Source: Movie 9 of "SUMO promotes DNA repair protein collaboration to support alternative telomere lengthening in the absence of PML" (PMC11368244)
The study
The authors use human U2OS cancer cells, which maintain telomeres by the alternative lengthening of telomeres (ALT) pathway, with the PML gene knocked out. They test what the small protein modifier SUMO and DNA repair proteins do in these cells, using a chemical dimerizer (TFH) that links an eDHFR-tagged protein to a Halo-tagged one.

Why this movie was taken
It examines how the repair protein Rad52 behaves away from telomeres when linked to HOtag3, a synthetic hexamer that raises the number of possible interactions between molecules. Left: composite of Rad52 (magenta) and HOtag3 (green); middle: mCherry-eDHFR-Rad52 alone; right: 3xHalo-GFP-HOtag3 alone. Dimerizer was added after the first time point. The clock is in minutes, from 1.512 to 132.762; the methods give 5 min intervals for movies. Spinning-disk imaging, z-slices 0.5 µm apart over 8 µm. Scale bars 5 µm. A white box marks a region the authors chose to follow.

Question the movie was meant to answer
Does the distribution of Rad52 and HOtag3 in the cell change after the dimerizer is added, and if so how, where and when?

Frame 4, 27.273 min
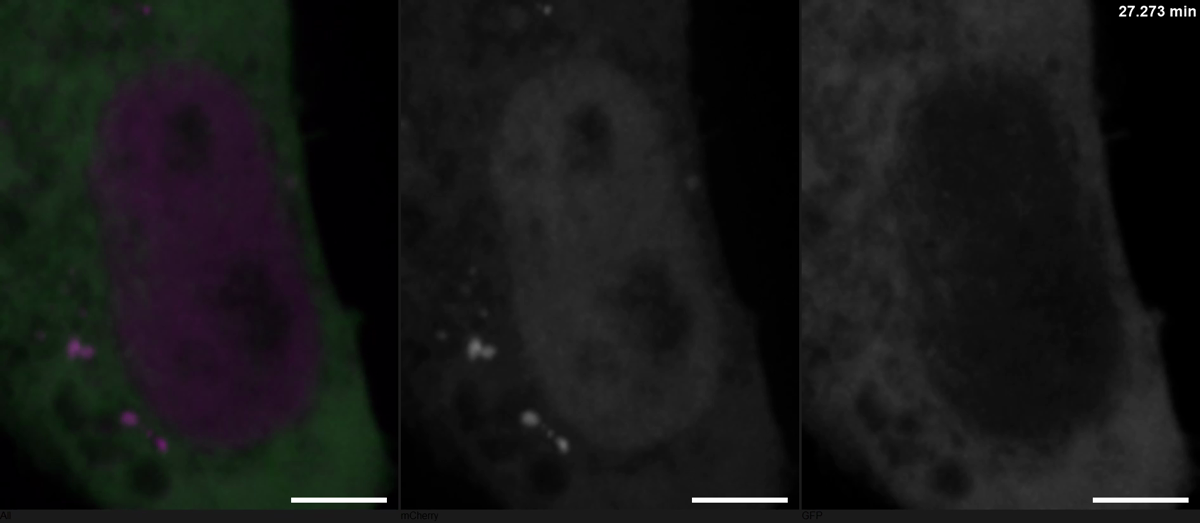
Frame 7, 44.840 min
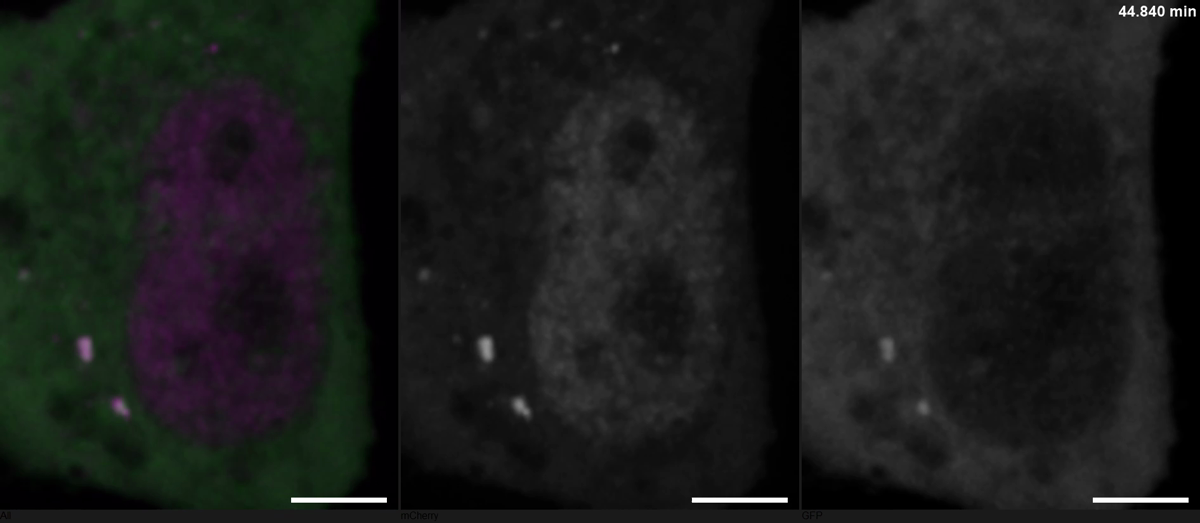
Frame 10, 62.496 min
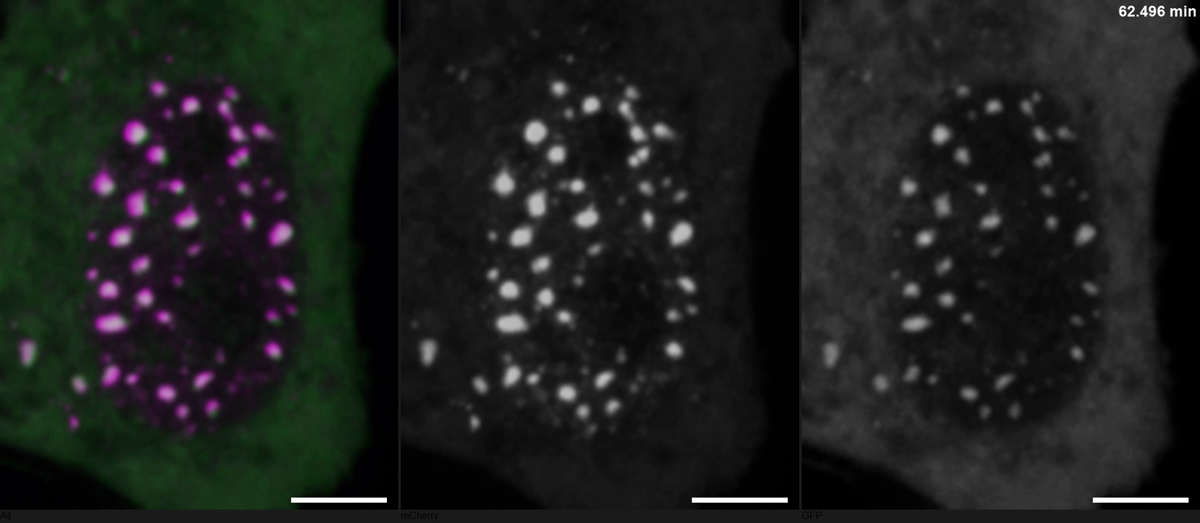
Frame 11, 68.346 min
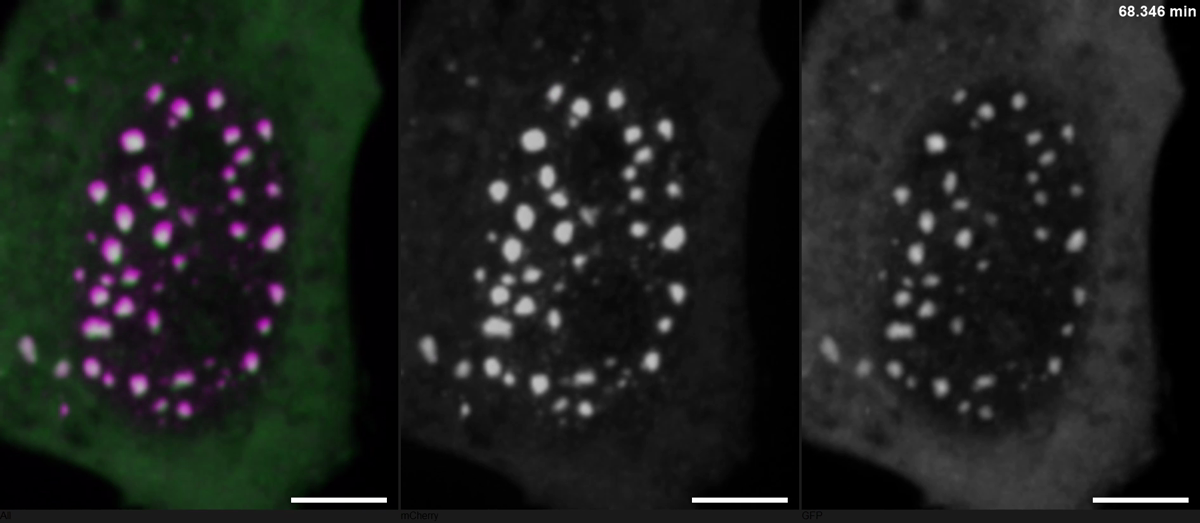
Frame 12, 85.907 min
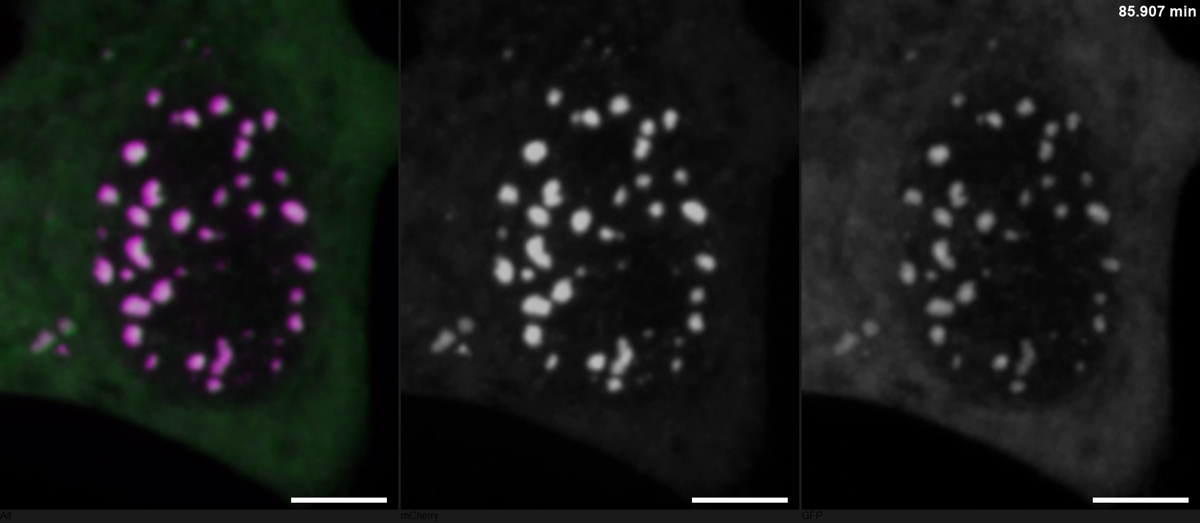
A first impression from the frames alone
Abrupt nucleus-wide conversion that begins as a fine, partly connected mesh rather than isolated droplets. Frames: Rad52 is mottled in frame 7, a dense field of fine and partly joined clusters in frame 8, separate bodies with tails in frame 9 and compact bodies in frame 10, while the nucleoplasm between them dims. The change occurs across the whole nucleus within about three intervals, without a telomere anchor. Inference: the system may cross deep into an unstable regime (spinodal-like demixing), or Rad52 may first decorate a chromatin network and then bead up. Nucleation at a few fixed sites would more likely give sparse bright spots first.

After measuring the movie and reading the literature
Rad52 mottles nucleus-wide before beading into droplets
In the one cell filmed, Rad52 turned faintly mottled throughout the nucleus at about 45 minutes and gathered into dozens of round bodies within three frames, but the mesh seen at the start cannot be told apart from random mottling or crowded, blurred small spots.

This rests on one cell (1 of 1 Rad52-HOtag3 movie), and the tests that would settle the mechanism, imaging at seconds with DNA and telomere labels, cannot be run on it.

Rad52 fills the nucleoplasm at first, while HOtag3, its hexameric partner, is mostly cytoplasmic. Cytoplasmic Rad52 foci pick up HOtag3 at about 33-45 min. Then nuclear Rad52 changes everywhere outside the nucleoli: faintly mottled at 44.8 min, a dense field of small bright clusters at 50.7 min, separate bodies at 56.6 min and compact bodies at 62.5 min. Contrast (CV) goes 0.077, 0.117, 0.270, 0.572, 0.713 over frames 6 to 10. The first step is real: nuclear Rad52 texture rises about 70% while cytoplasmic and GFP textures stay flat. The first reader was right that the change is abrupt, nucleus-wide and starts fine. Dimming between bodies is real by frame 10, but the first fall in the median is matched by the cytoplasm.

The 'partly connected mesh' is not established. Frame 8 is as fragmented as random mottling and close to simulated random blurred spots. Frame 7 is up to about 2 SD more connected than random, but frame 6, before the change, exceeds random by more. The same test clearly recognises frames 9 and 10 as separate droplets. Power rises at all scales; after frame 7 it rises fastest near 1.1-2 µm, but that favoured scale shifts from frame to frame and does not stay fixed.

The likeliest account (about 55%, inferred) is that very many small clusters form nearly together and then merge, as described for engineered condensates in U2OS nuclei. Two results cut against it: frame 7's symmetric brightness needs denser clusters than I simulated, and positions do not carry over from frame 7 to 8. A spinodal (about 20%; reported in one cell with another tool) or a chromatin template (about 17%) remain open. Nuclear entry of HOtag3 as the trigger is only a suggestion: the GFP ratio over the nucleus rose to 0.62 by frame 5 but was flat through the conversion.

The other movies do not help: BLM's onset falls in a 14-minute gap, and Rad51AP1 forms only sparse foci. The paper reports condensates and coalescence, and Fig. 5F shows 0, 30, 60 and 130 min, leaving out the two informative frames. What is left as new is a transient mottled stage of Rad52 in one cell.

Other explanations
1. Spinodal-like demixing, about 20%. For: f7 mottle is symmetric and nucleus-wide; growth f7-f9 is fastest at 1.1-2 µm; f7 largest piece about 2 SD above random. Against: the fastest-growing scale shifts instead of staying fixed; the same connectivity excess is present before conversion; f8 is already strongly skewed.
2. Rad52 decorating a chromatin or interchromatin network first, about 17%. For: texture persists f6-f7 (0.40, null 0.21±0.06); nucleoli excluded. Against: f5-f6 persistence is similar (0.46, a check, with a looser mask and null), so it may be pre-existing texture; f6 and f7 do not predict f8 (0.26 and 0.25, nulls 0.26 and 0.24). No DNA label.
3. Growth from a few fixed seeds or telomeres, about 4%: a dense field appears within one 5.9 min interval, unlike Rad51AP1's sparse foci. No telomere marker, so telomere anchoring is not tested.
4. Focus, smoothing or display artefact for the whole change, about 4%: other textures are flat at f7. But the nuclear area measured falls 192 to 161 µm² and the outline indents f4-f7, and image smoothing may shape the finest blotches.

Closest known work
Nearest: PMC10104779 (opened), Corelets in U2OS nuclei: 'fast quench, where many small condensates nucleate nearly simultaneously', then coalescence. Same as the best explanation. Differs: FUS-ferritin, light, seconds.
PMC12666831 (opened): Corelets in U2OS/HFF nuclei; one cell 'displayed a spinodal decomposition rather than condensation to spherical droplets', attributed to high expression. Same: oligomer-driven nuclear demixing. Differs: a spinodal claimed there, not demonstrable here.
PMC12254321 (opened): U2OS Corelets; number rises in the first minute, then plateaus and coarsens; chromatin heterogeneity affects growth.
PMC11238092 (opened): chromatin binding alters BRD4 condensate nucleation rate; bears on rival 2.
PMC11368244 (source, opened): this cell's condensates and coalescence, without the early frames analysed.
Left as new: only the mottled intermediate of Rad52-HOtag3 in one cell. Bracha et al. 2018 was seen only as a citation, not opened.

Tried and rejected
- First spectrum run gave NaN (division outside the mask); redone.
- First Euler-number comparison used rough surrogates full of tiny holes and made even pre-conversion frames look abnormal; replaced by band-limited surrogates.
- Position tracking fails f6-f8, f7-f8, f7-f9 and f8-f10 (0.26, 0.25, 0.21, 0.22; nulls 0.26, 0.24, 0.20, 0.20), is marginal f8-f9 and works f9-f10; no claim that the pattern persists or is remade.
- Rad52 mass bookkeeping avoided from f9 on because of display clipping.
- Nuclear masks failed from f11; measurements stop at f10. Nucleoli were masked by hand-placed circles.

